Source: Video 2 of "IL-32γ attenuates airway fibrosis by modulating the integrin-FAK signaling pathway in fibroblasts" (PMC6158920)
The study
The authors use mouse models of chronic airway inflammation and bleomycin-induced lung fibrosis, and cultured human lung fibroblasts (MRC-5 line), to test what recombinant IL-32γ does in fibrosis and in integrin-FAK signalling.

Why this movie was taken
It is one of two live-imaging movies following added recombinant IL-32γ in MRC-5 cultures. Cells were treated with IL-32γ labelled with the fluorescent dye Flamma496 (green), washed with medium after 10 min, and imaged on a Nikon Ti-E inverted microscope with an EMCCD camera. Green reports the labelled protein; no membrane, nuclear or other marker is mentioned. Single panel; stated magnification 600×, no scale bar seen. The printed clock runs from 00:00 to 01:00, probably hours:minutes, since the paper states 60 min of imaging; whether zero is the addition of protein or the start of filming is not stated. How this movie differs from Video 1 is not stated.

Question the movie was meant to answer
Where is the labelled IL-32γ relative to the cells, and does its distribution or signal change over the imaging period?

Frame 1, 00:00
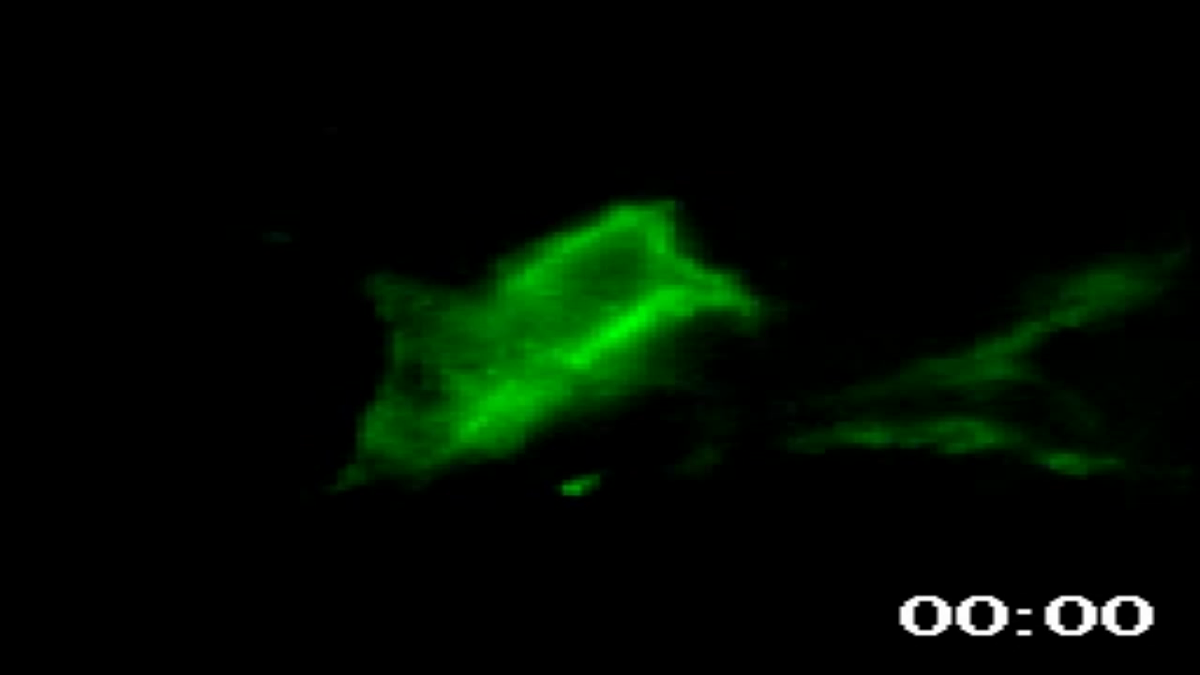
MRC-5 lung fibroblasts have taken up or bound the added IL-32γ: after the wash the labelled protein stays with the cells, while the medium around them is dark. Fibroblasts build and pull on lung matrix, gripping it through integrins. Matrix-bound integrins cluster and activate focal adhesion kinase (FAK), which supports spreading, contractility and, in fibrosis, excess matrix production. IL-32γ is usually made inside cells, but other work reports that IL-32 can bind integrins such as αVβ3, so added protein could act on this pathway from outside. The movie asks where the protein goes over an hour; it does not report FAK activity.

At clock zero, one spread, angular fibroblast carries most of the signal. IL-32γ is strongest along its lateral margins and in a ridge along one flank, and extends into its tapered corners. This pattern would fit protein at the plasma membrane, but thicker or folded cell edges would also look brighter. A dimmer oval area lies inside one end, possibly over the nucleus. Neighbouring processes carry weaker, strand-like signal, and one small bright patch lies apart, perhaps an aggregate or a piece of another cell. Without a membrane marker, surface-bound and internalised protein cannot be separated, and no clear field of endocytic puncta is resolved.

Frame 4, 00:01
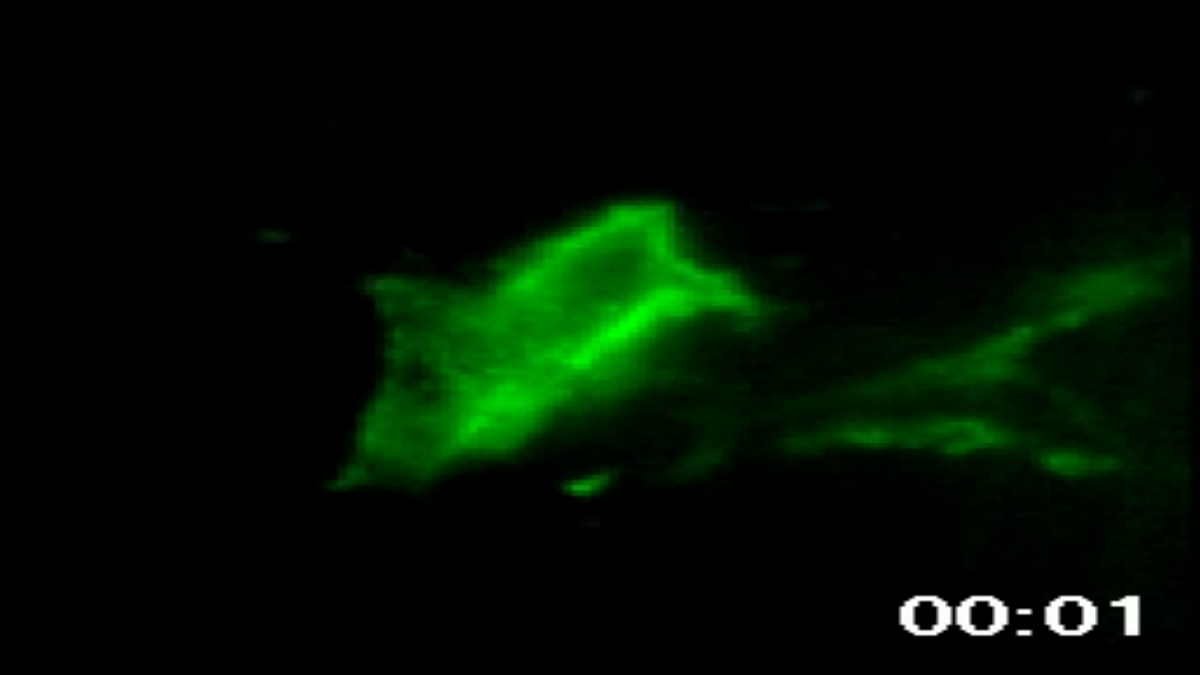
The fibroblasts hold the labelled IL-32γ in essentially the same places over this interval, about a minute if the clock reads hours and minutes. The main cell keeps its outline, tapered corners, marginal signal and flank ridge, and the dimmer oval stays put, with no sign of protein gathering into moving puncta or draining from the edges. This suggests that most of the protein is retained rather than freely exchanging with the medium, but it does not tell surface binding from uptake: receptor-driven endocytosis usually takes minutes to redistribute a ligand, so a stable pattern this early fits either.

One labelled thing does move. The small bright patch slides toward the neighbouring processes by about a third of its own length, while the main cell and the processes stay still, so this is not stage drift. It may be a piece of a moving cell or a loose aggregate.

Signal also rises slightly everywhere, by about the same amount over the main cell's margins, its oval, its thin side and the cell-free space next to it. An equal rise is more likely background, from residual or released protein, out-of-focus light or a change in display scaling, than new binding.

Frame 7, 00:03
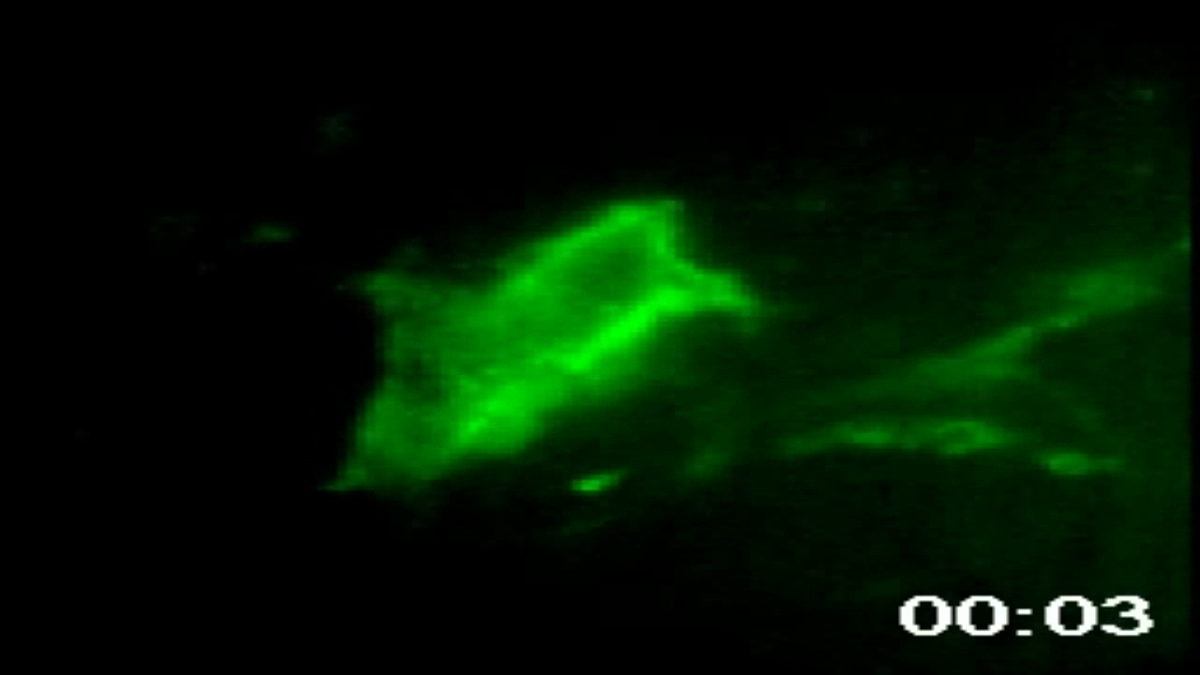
The fibroblasts still hold IL-32γ where it was. The main cell keeps its bright margins, flank ridge and dimmer oval, and the strands and beads on the neighbouring processes do not move. Only the small bright patch continues to slide toward the lower process. No puncta form or travel inward, so there is still no visible sign of bulk endocytic sorting, although vesicles too small or dim to resolve could be missed.

What changes in brightness is a gradual rise in diffuse signal that lifts the cell-free space along with the cells. The main cell's margins and oval gain no more than the empty space beside it, and faint specks become visible beyond it. This joint rise supports the earlier background reading over new binding. Uneven illumination, out-of-focus light from cells nearby or a display change could produce it. Protein released into the medium is less obvious, because the haze looks one-sided, but it cannot be excluded: the darkest values are cut to black, which could hide weak haze on the far side. The slight gain in the main cell should not be read as uptake.

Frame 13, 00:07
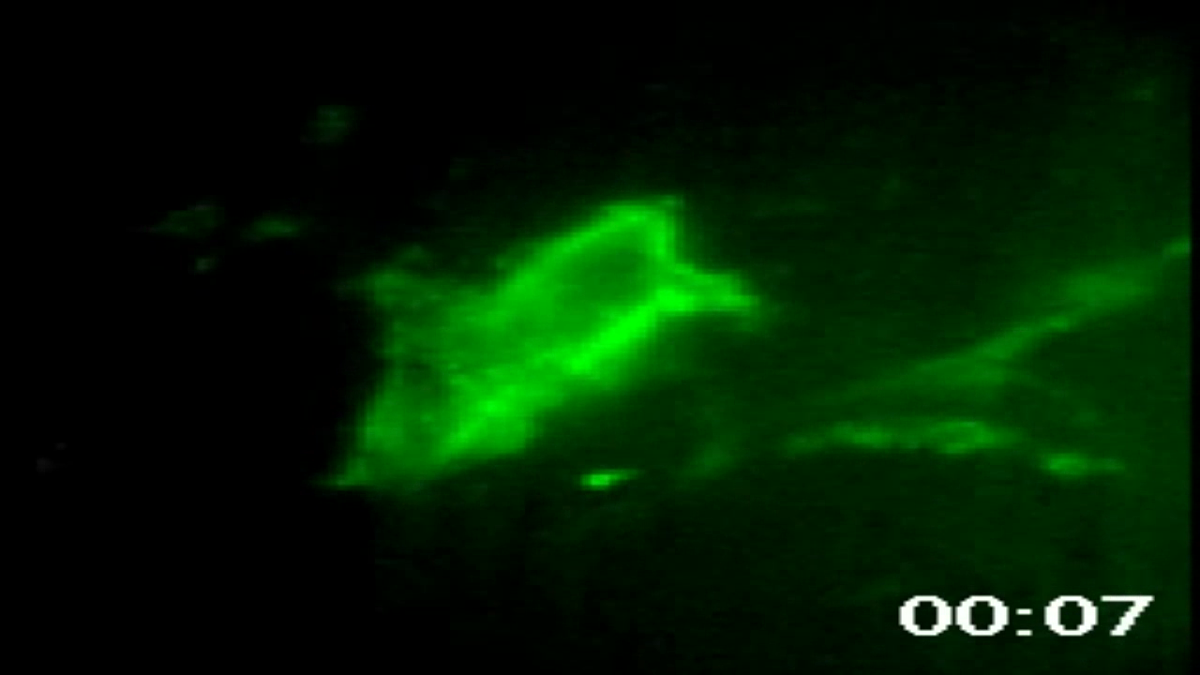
The main fibroblast still retains IL-32γ along its margins and flank ridge, with the dimmer oval unchanged and no resolved puncta moving inward. In other cells, ligands taken up by clathrin-coated pits often reach early endosomes within about 5 to 10 minutes, and these cells also had the 10-minute loading step. The lack of visible sorting therefore makes rapid bulk transfer into large endosomes less likely now, but slow turnover at the surface, small vesicles or protein already inside before filming all remain possible.

The diffuse signal keeps rising gradually, around the neighbouring processes and now beside the main cell, while the processes keep their shape and beads. A shared rise still favours background or display over new binding. Faint specks beyond the main cell also become clearer and begin to shift slightly, so they could be weakly labelled edges of another cell rather than protein stuck to the substrate. The small bright patch keeps creeping toward the lower process, more slowly than in the first minutes, while the main cell and beads hold their places.

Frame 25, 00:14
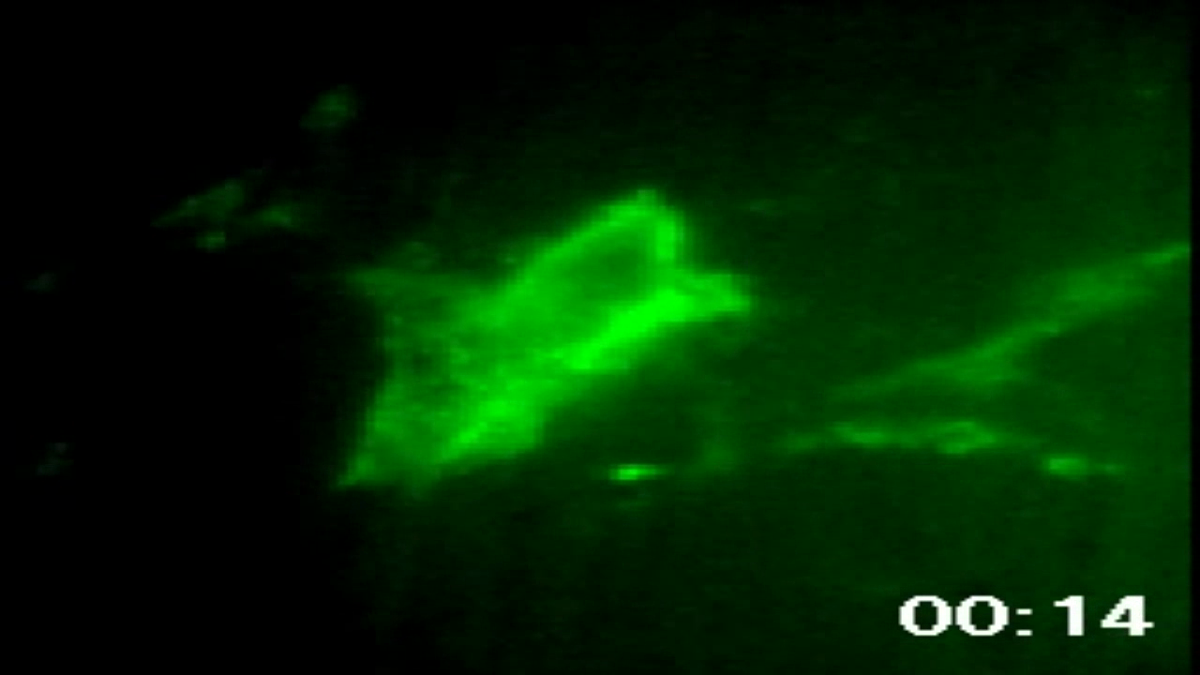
The main fibroblast is now slowly reshaping while keeping its IL-32γ. Its thin upper corner draws in and rounds off late in the interval, and the flank ridge broadens toward the neighbouring corner, so the labelled protein moves with the cell edge. This is probably ordinary actomyosin-driven remodelling of a crawling or gripping fibroblast; without an untreated cell it cannot be credited to IL-32γ. The thicker ridge could be membrane folding or a thicker edge rather than newly gathered protein. The oval persists, but the margin opposite the ridge begins to stand out less from the cell interior, perhaps because that edge is flattening. No resolved puncta move inward, so bulk endocytic transfer is still not visible.

The small bright patch creeps about its own length toward the neighbouring processes, whose beads stay in place, which argues against stage drift. It may be an aggregate carried by a dim cell, or part of one. The specks beyond the main cell also shift and change shape, which fits weakly labelled cell edges. Diffuse signal rises further, by about a third.

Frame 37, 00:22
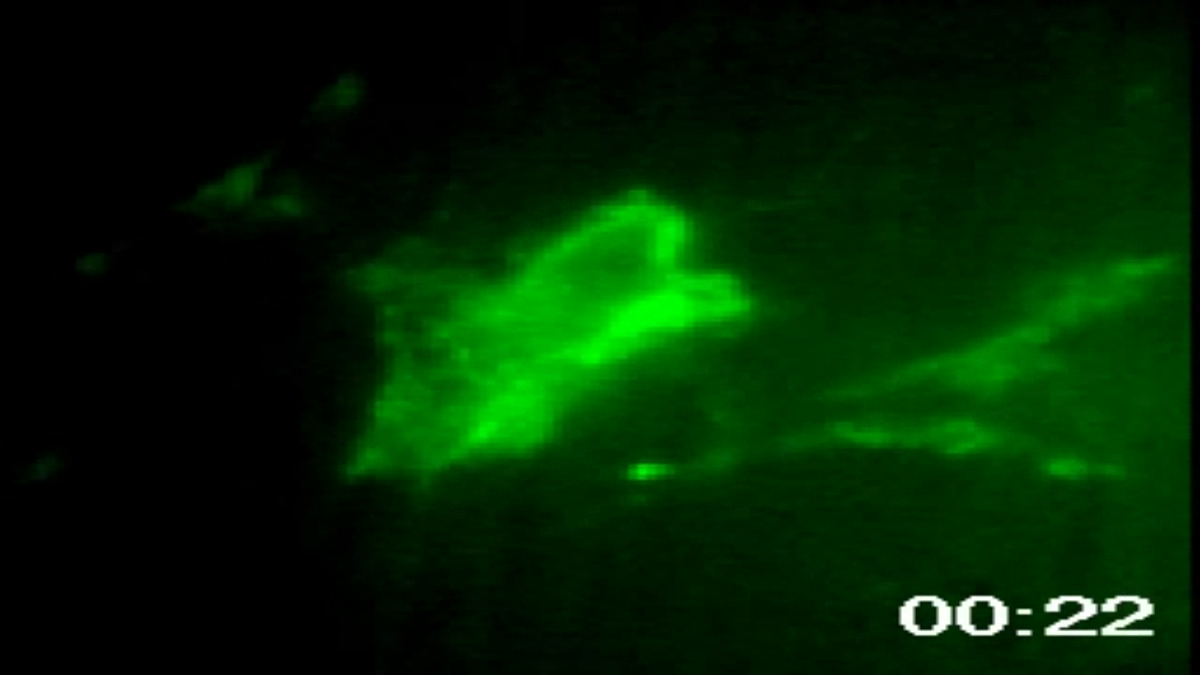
The fibroblasts keep their IL-32γ while their edges slowly remodel. The main cell's two neighbouring corners become blunter, and the tip of its lower thin corner draws in slightly, while the rest of that thin side holds its place and dims a little. The flank ridge and oval persist, but the margin opposite the ridge keeps losing contrast and is now a faint line, as if that edge were flattening. Labelled protein therefore still follows the cell's shape, probably as actomyosin tension and adhesion turnover reshape it. The thin side looks more mottled, and one small spot stays put there for several minutes; it could be a vesicle, a membrane fold or an adhesion, but it is not followed inward, so uptake remains unproven.

From about 00:20 a blurred labelled body enters the field beyond the upper process and passes over it, heading toward the main cell. Its blur and speed suggest a floating aggregate or cell fragment above the focal plane.

The upper process slowly withdraws its far tip, while the lower process keeps its beads in place. The bright patch slows, and a faint strand between it and that process is clearer, favouring a cell-attached patch. Beyond the main cell, most weak specks shift toward it but one moves the other way, so they fit cell edges better than stage drift.

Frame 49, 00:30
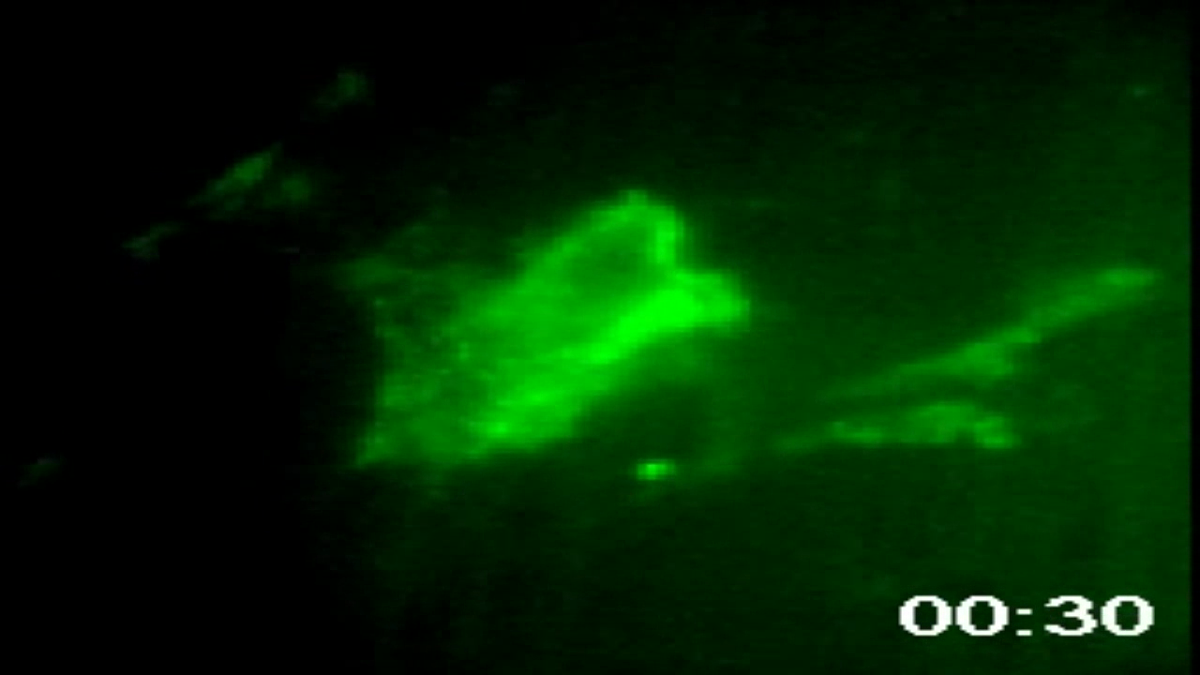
A blurred, labelled body reaches the main fibroblast. Since about 00:20 it has crossed roughly the length of that cell in some three minutes, far faster than any cell edge here, and at 00:23 to 00:24 it meets the gripping corner and merges with the flank signal. A faint veil beside the ridge appears with its arrival and stays. A floating aggregate or cell fragment has probably settled on or over the cell, so this veil need not be a new lamella or protein redistributed by the cell; contact itself cannot be proved in one focal plane.

The lower neighbouring process then abruptly lets go at its far end. Its outermost bead holds its place until 00:25, then snaps inward between two successive images, under 40 seconds apart, and abuts the rest of the process. The bead is kept, so this is recoil rather than bleaching or focus loss, and it fits an adhesion failing under actomyosin tension. That it follows the body's arrival by about a minute may be coincidence. The patch was already slow and does not respond, so any link to this process is slack or absent.

The upper process still withdraws slowly. The main cell keeps its ridge and oval, but the margin opposite the ridge has become faint, and its lower thin corner pulls in slightly. Beyond it, the outermost moving speck advances toward the cell while a farther one stays put. No puncta can be followed inward.

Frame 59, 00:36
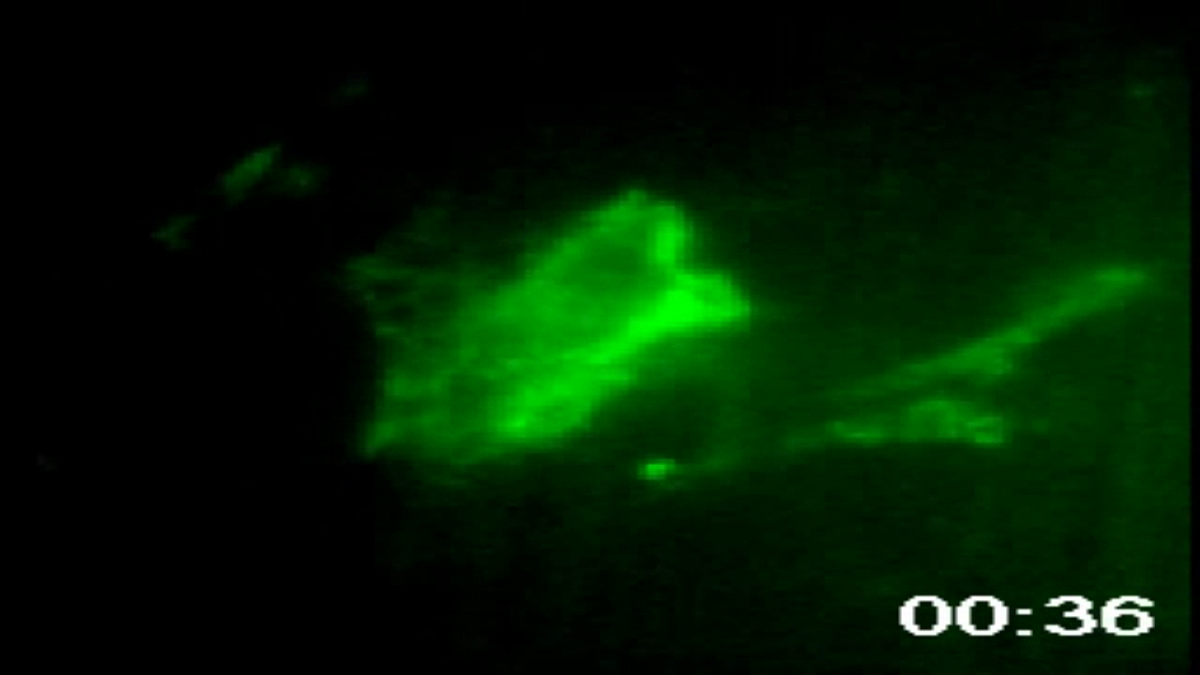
The main fibroblast keeps most of its IL-32γ while its lower thin corner pulls in. The edge between its two outer corners keeps the shallow inward curve it has had from the start. Edges under actomyosin tension often bow inward between adhesions, so these corners are probably still gripping. The thin region dims and looks more net-like, perhaps from membrane folds or fibres showing through as haze drops. A few small spots there become less distinct without travelling, so they do not show uptake. The ridge and oval persist, as does the short bright edge between the upper end and the notch, but the margin opposite the ridge no longer forms a distinct line along most of its length. Flattening of that edge would do this; so would label leaving it.

Diffuse signal now falls, reversing the earlier rise, and the farthest specks nearly vanish. Because cell-free space dims too, a change in illumination, focus or display is likelier than IL-32γ leaving the cells, though clearance of released protein cannot be excluded.

The outermost moving speck still advances toward the main cell. The lower process, after its abrupt recoil, shortens only slightly. The strand between it and the nearly still bright patch is clearer, supporting a cell-attached patch, though lower haze also helps reveal it.

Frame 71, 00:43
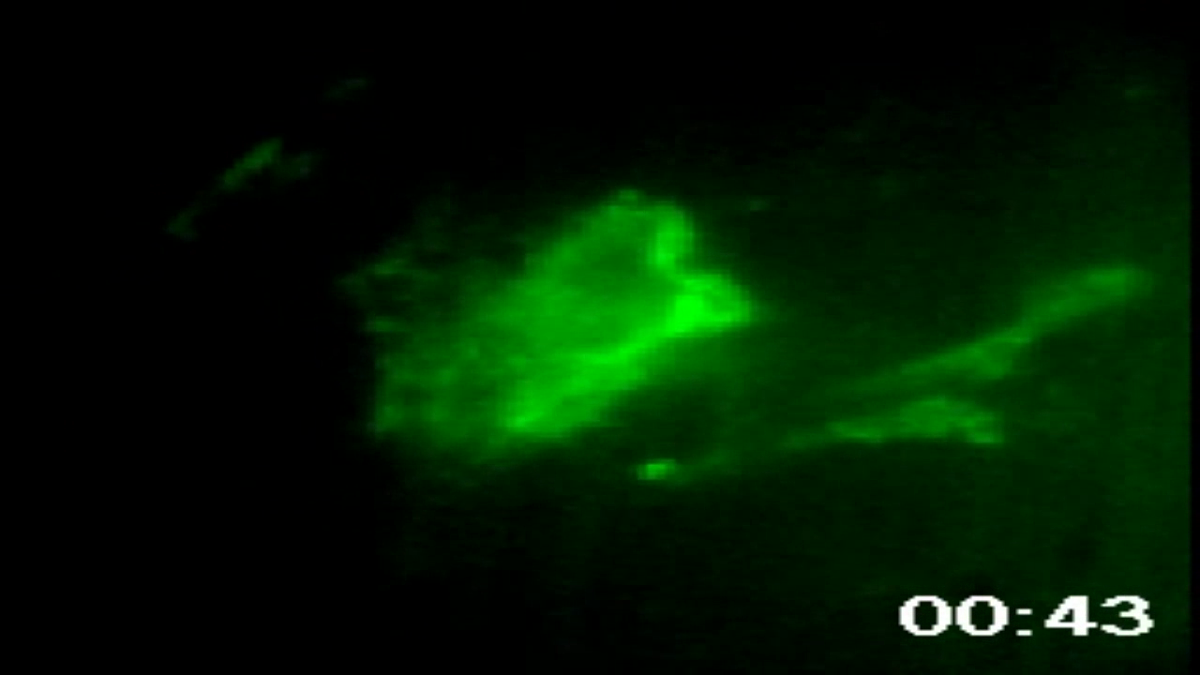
The main fibroblast continues a slow, local remodelling and keeps most of its IL-32γ. Its lower thin corner gradually pulls in and loses its point, probably as a gripping adhesion there weakens under actomyosin tension; unlike the lower process's earlier recoil, no sudden release is seen. The upper end becomes blunter, with a small knob at its tip. The thin side and lower flank ridge dim slightly, which could reflect cell thinning, a small focus change, bleaching or some loss of protein.

A faint spot in the thin region stays in place for several minutes and then becomes indistinct, so it gives no evidence of endosomes moving inward. The main ridge, the oval and the short edge above the notch still persist, but the margin opposite the ridge now grades smoothly into the cell body.

Beyond this cell, the weak specks draw into a thin, nearly continuous line, strengthening the reading of a weakly labelled cell edge. The bright patch barely moves, and the recoiled process creeps inward only slightly, so most of its tension was probably spent in the recoil.

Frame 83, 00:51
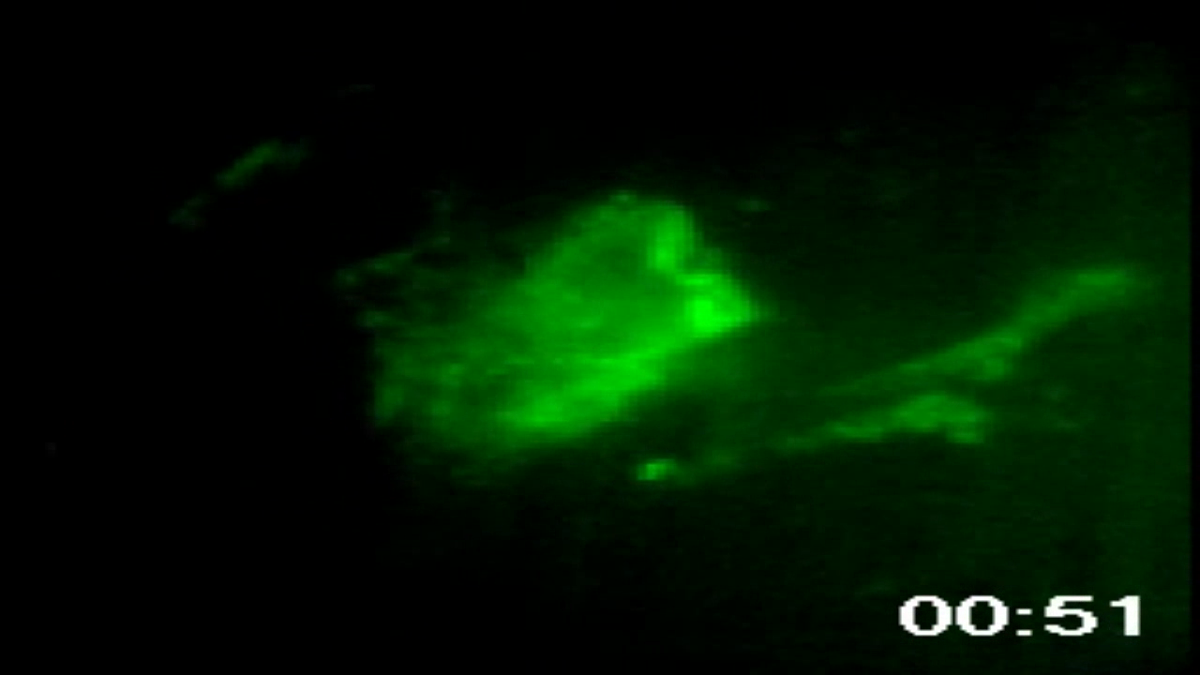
The main fibroblast is remodelling its flank while keeping most of its IL-32γ. The narrow ridge gradually broadens and softens, and its link to the neighbouring corner dims, while that corner stays compact and bright. Weak signal spreads just outside the ridge and fills part of the notch above the corner. A membrane fold is probably relaxing as thin lamella extends between gripping points, spreading the label over more area. A local change in height, or remains of the blurred body that arrived at this flank around 00:24, could look similar, but the corner and the separate patch stay sharp, so general focus loss is unlikely.

A fine streak appears across the cell beside the ridge, perhaps a small fold or membrane draped over an actin bundle. The lower thin corner rounds further. The thin side remains net-like, with no spots traceable inward, so uptake is still unproven.

The recoiled process pulls in again, somewhat faster than before, so tension still acts on it. The patch stays put, while the weak line beyond the main cell dims and partly breaks up.

